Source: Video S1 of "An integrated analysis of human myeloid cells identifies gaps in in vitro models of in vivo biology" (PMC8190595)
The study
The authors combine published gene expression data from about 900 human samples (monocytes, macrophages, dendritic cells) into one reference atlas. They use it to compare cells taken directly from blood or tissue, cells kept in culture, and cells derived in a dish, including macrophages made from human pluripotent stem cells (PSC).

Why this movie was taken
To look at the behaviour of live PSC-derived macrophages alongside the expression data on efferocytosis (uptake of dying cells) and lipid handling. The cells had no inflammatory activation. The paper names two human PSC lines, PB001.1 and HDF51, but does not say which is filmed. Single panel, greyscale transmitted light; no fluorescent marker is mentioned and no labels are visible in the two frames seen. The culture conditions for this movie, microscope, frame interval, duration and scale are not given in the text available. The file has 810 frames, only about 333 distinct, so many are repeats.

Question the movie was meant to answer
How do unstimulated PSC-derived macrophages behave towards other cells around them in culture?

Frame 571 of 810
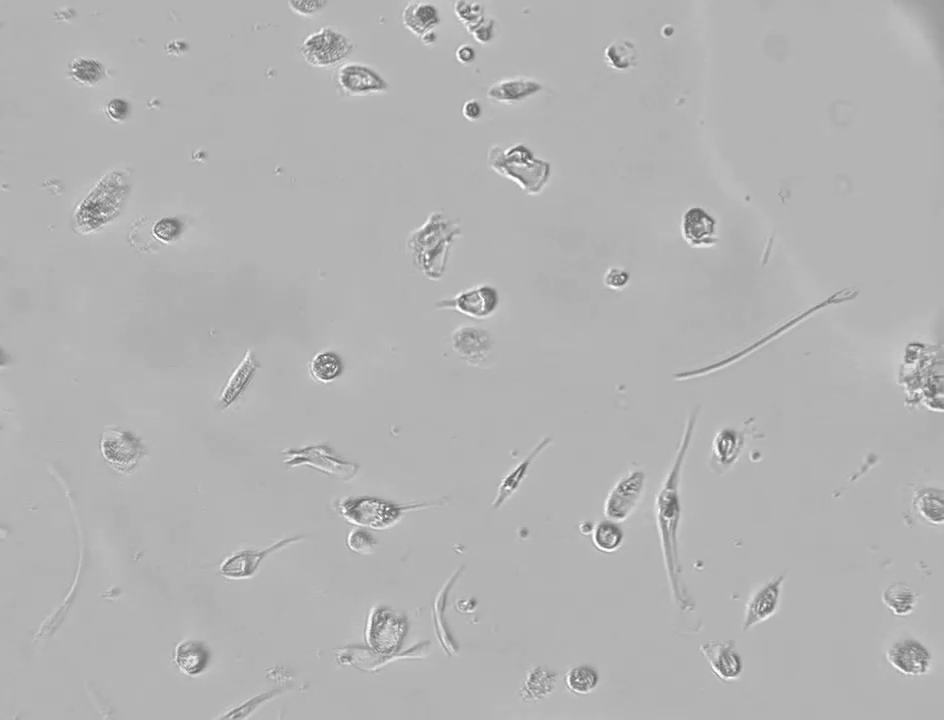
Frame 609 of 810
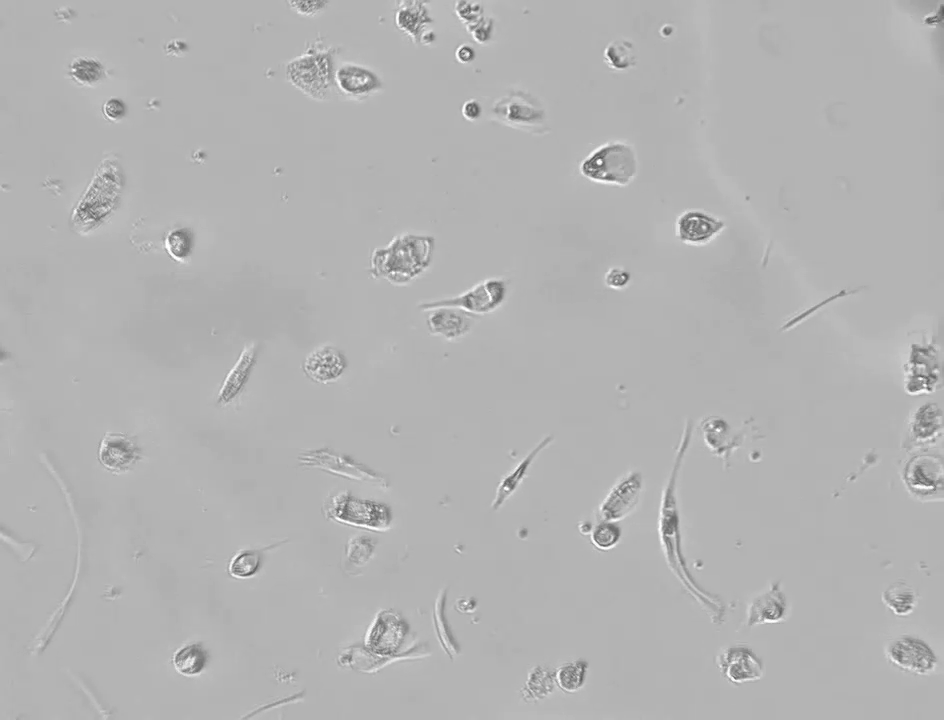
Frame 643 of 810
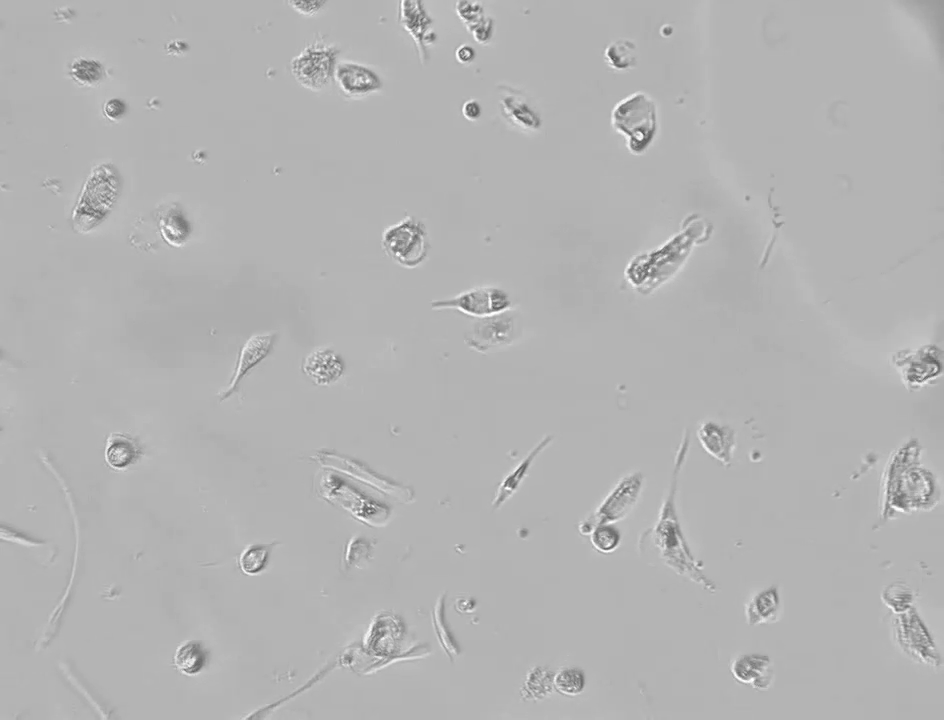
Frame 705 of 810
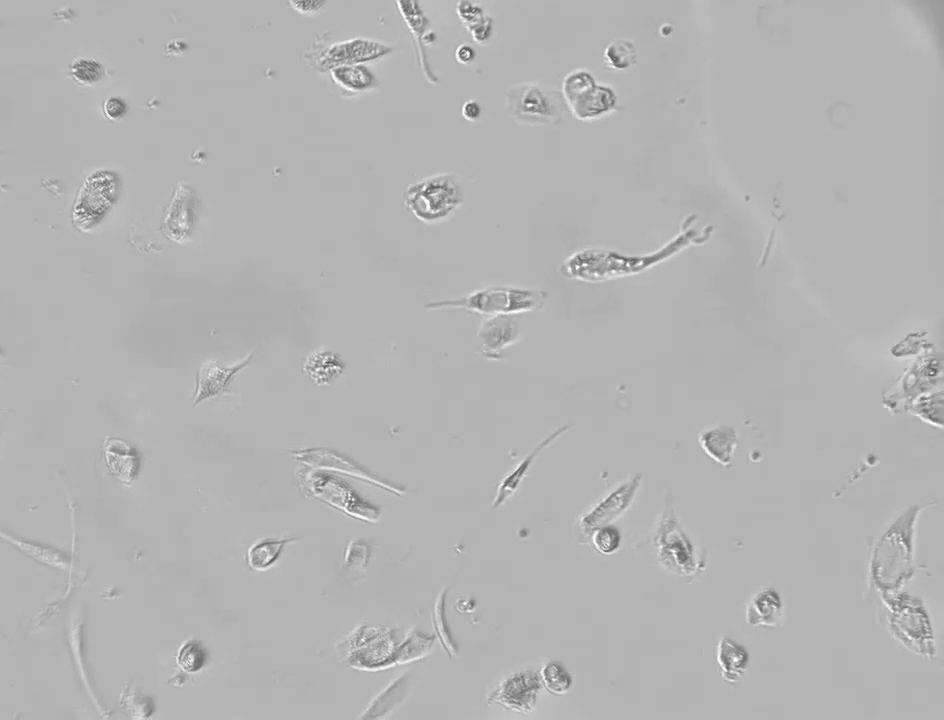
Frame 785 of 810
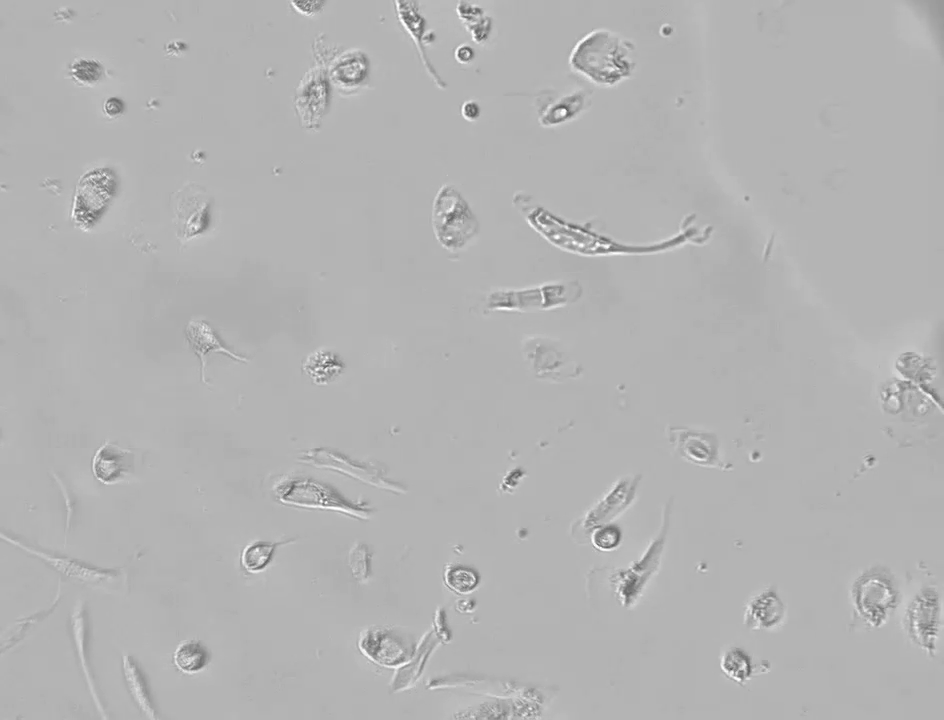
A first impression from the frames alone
A tiny satellite present for most of the movie vanishes at the striped macrophage's tip, while the larger round cell beside it is spared. Seen: the satellite sits beside the round cell from frame 1 to 643, despite lamellae spreading nearby from frame 160. At 643 the striped macrophage's end meets it. By 683-705 it is no longer visible, while the round cell stays sharp to 797. Inference: selective uptake of the smaller object by the same macrophage that spares the larger one would support a size or 'eat-me' signal rule. It could also be hidden beneath the cell's base.

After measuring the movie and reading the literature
Macrophage grabs a tiny body, leaves its neighbour
In one filmed event, a human stem-cell-derived macrophage reaches a tiny body and appears to pull it in within one frame step, leaving the round cell beside it, but a neighbouring macrophage takes longer debris and leaves an even tinier particle, so "smaller is eaten first" does not hold here.

What cannot be tested comes first. The movie has no label and no depth, so closure of a phagosome, death of the satellite, life of the round cell and any eat-me signal are all unmeasured. The event is one of one.

What is seen is clear. A small body sits beside a round cell from the first frame to 647 and is lost by the next decoded frame, 649, more abruptly and earlier than the first reader thought. The whole-frame change at that step is the 92nd percentile of distinct steps, and other static particles persist, so this is not a splice or a focus jump. A faint extension of the striped macrophage crosses above the round cell and meets the body in the preceding frames. In the next frame the site is bare and a granular knob lies in the macrophage tip. A whole-field search that finds the body before 649 finds no in-focus copy afterwards.

Some results weaken this. Tip contrast rises above its earlier maximum, but the step is only slightly above the largest earlier one (1556 against 1448). The round cell's area is too noisy to exclude merger by area alone. A body carried under the tip, or floating out of focus, remains possible. I therefore put capture at about 80% and internalisation at about 65%.

The round cell was available: the gap to the macrophage was at most 2 px at every sampled frame from 387 to 647, across 101 distinct frames. It remains at 809.

'Smaller is preferred' fails in this field. The neighbouring macrophage removes two of two crescents larger than the satellite and leaves one of one smaller particle despite prolonged apposition. That is three of three objects against the rule, though from a different macrophage. Both crescents are smaller in area than the round cell, so an upper size limit is not excluded. Target identity or adhesion is the likeliest reason for the choice, by inference only.

The paper shows the movie as active engulfment by unstimulated PSC-derived macrophages; the passages, Figure 5, graphical abstract and supplements I looked at add no analysis of selectivity. The nearest paper I opened shows human iPSC-derived macrophages taking up apoptotic cells with only basal uptake of live ones; size effects and protrusion-led capture are also published. What remains is a good single example of known behaviour. Removal of a bleb from its living parent is the least ordinary reading, and the satellite is already separate in frame 1.

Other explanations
1. Carried under or stuck on the tip without internalisation, about 15%. Not excluded by transmitted light. Hidden at its original site, under 3%: bare background for 25 distinct frames.
2. Merged with the round cell, about 5%. Area noise is too large to exclude it; the knob in the tip and unchanged round outline argue against it.
3. Detached and floated off, about 10%. Whole-field search finds no in-focus copy, but a floating body would be out of focus; the tip knob in the same frame argues against it.
4. Cut, focus or compression artefact, under 1%.
Why the round cell is left:
5. 'Smaller is preferred', about 5%: 3 of 3 other objects oppose it.
6. Upper size limit for this macrophage, about 15%: not excluded, since the crescents are smaller in area than the round cell.
7. Viability, eat-me signal or adhesion, about 55%: not measured. The round cell's interior changes more between frames (match 0.93) than the satellite (0.97) or particle (0.98), compatible with a living cell but also with wobble.
8. Chance or the movie ending at 809, about 25%.

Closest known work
Nearest: PMC8149813 (opened passages): human iPSC-derived macrophages take up apoptotic cells, with only basal uptake of live cells. Same: dead-over-live choice by this cell type. Differs: bulk pHrodo assays. What is left here is one unlabelled example of a choice between two touching objects, with no new rule.
PMC8190595 (source, opened): same movie, engulfment in general.
PMC3063157 (opened): IgM favours small beads and apoptotic particles, IgG takes small and large; size effects already studied.
PMC3632606 (opened passages): Fc density and size both affect uptake.
PMC3791455 (opened): filopodium then lamellipodium lift-off of bound bacteria, citing filopodia as tentacles that pull targets in. Same style of capture, other target.
PMC9947010 (opened): calreticulin clusters on apoptotic blebs, where SIRP-alpha does not recognise CD47; a possible mechanism, molecular imaging only.
PMC12716991 (opened passages): trogocytosis depends on target tension; here the body is already separate.
PMC5797608 (opened passages): review of viable versus apoptotic discrimination.

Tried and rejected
Tests run: persistence, splice, whole-field search, site cover, tip transfer, merger by area, gap to round cell, object sizes. Results against my reading: tip step barely above earlier variation; merger test underpowered; the gap line widens after 665; the crescents are smaller than the round cell. Census of small bodies was not turned into an uptake rate because contacts were not scored for each. One body at (671,390) is lost as a macrophage passes at 321-323, with a dark dot at its edge at 331: uncertain. One at (346,658) is caught by a thin process at 645 and drawn back by 659-671. A tailed object at the striped macrophage at 405-417 may be the neighbour's own trailing end: undecided. No scale or frame interval, so no physical sizes or speeds.

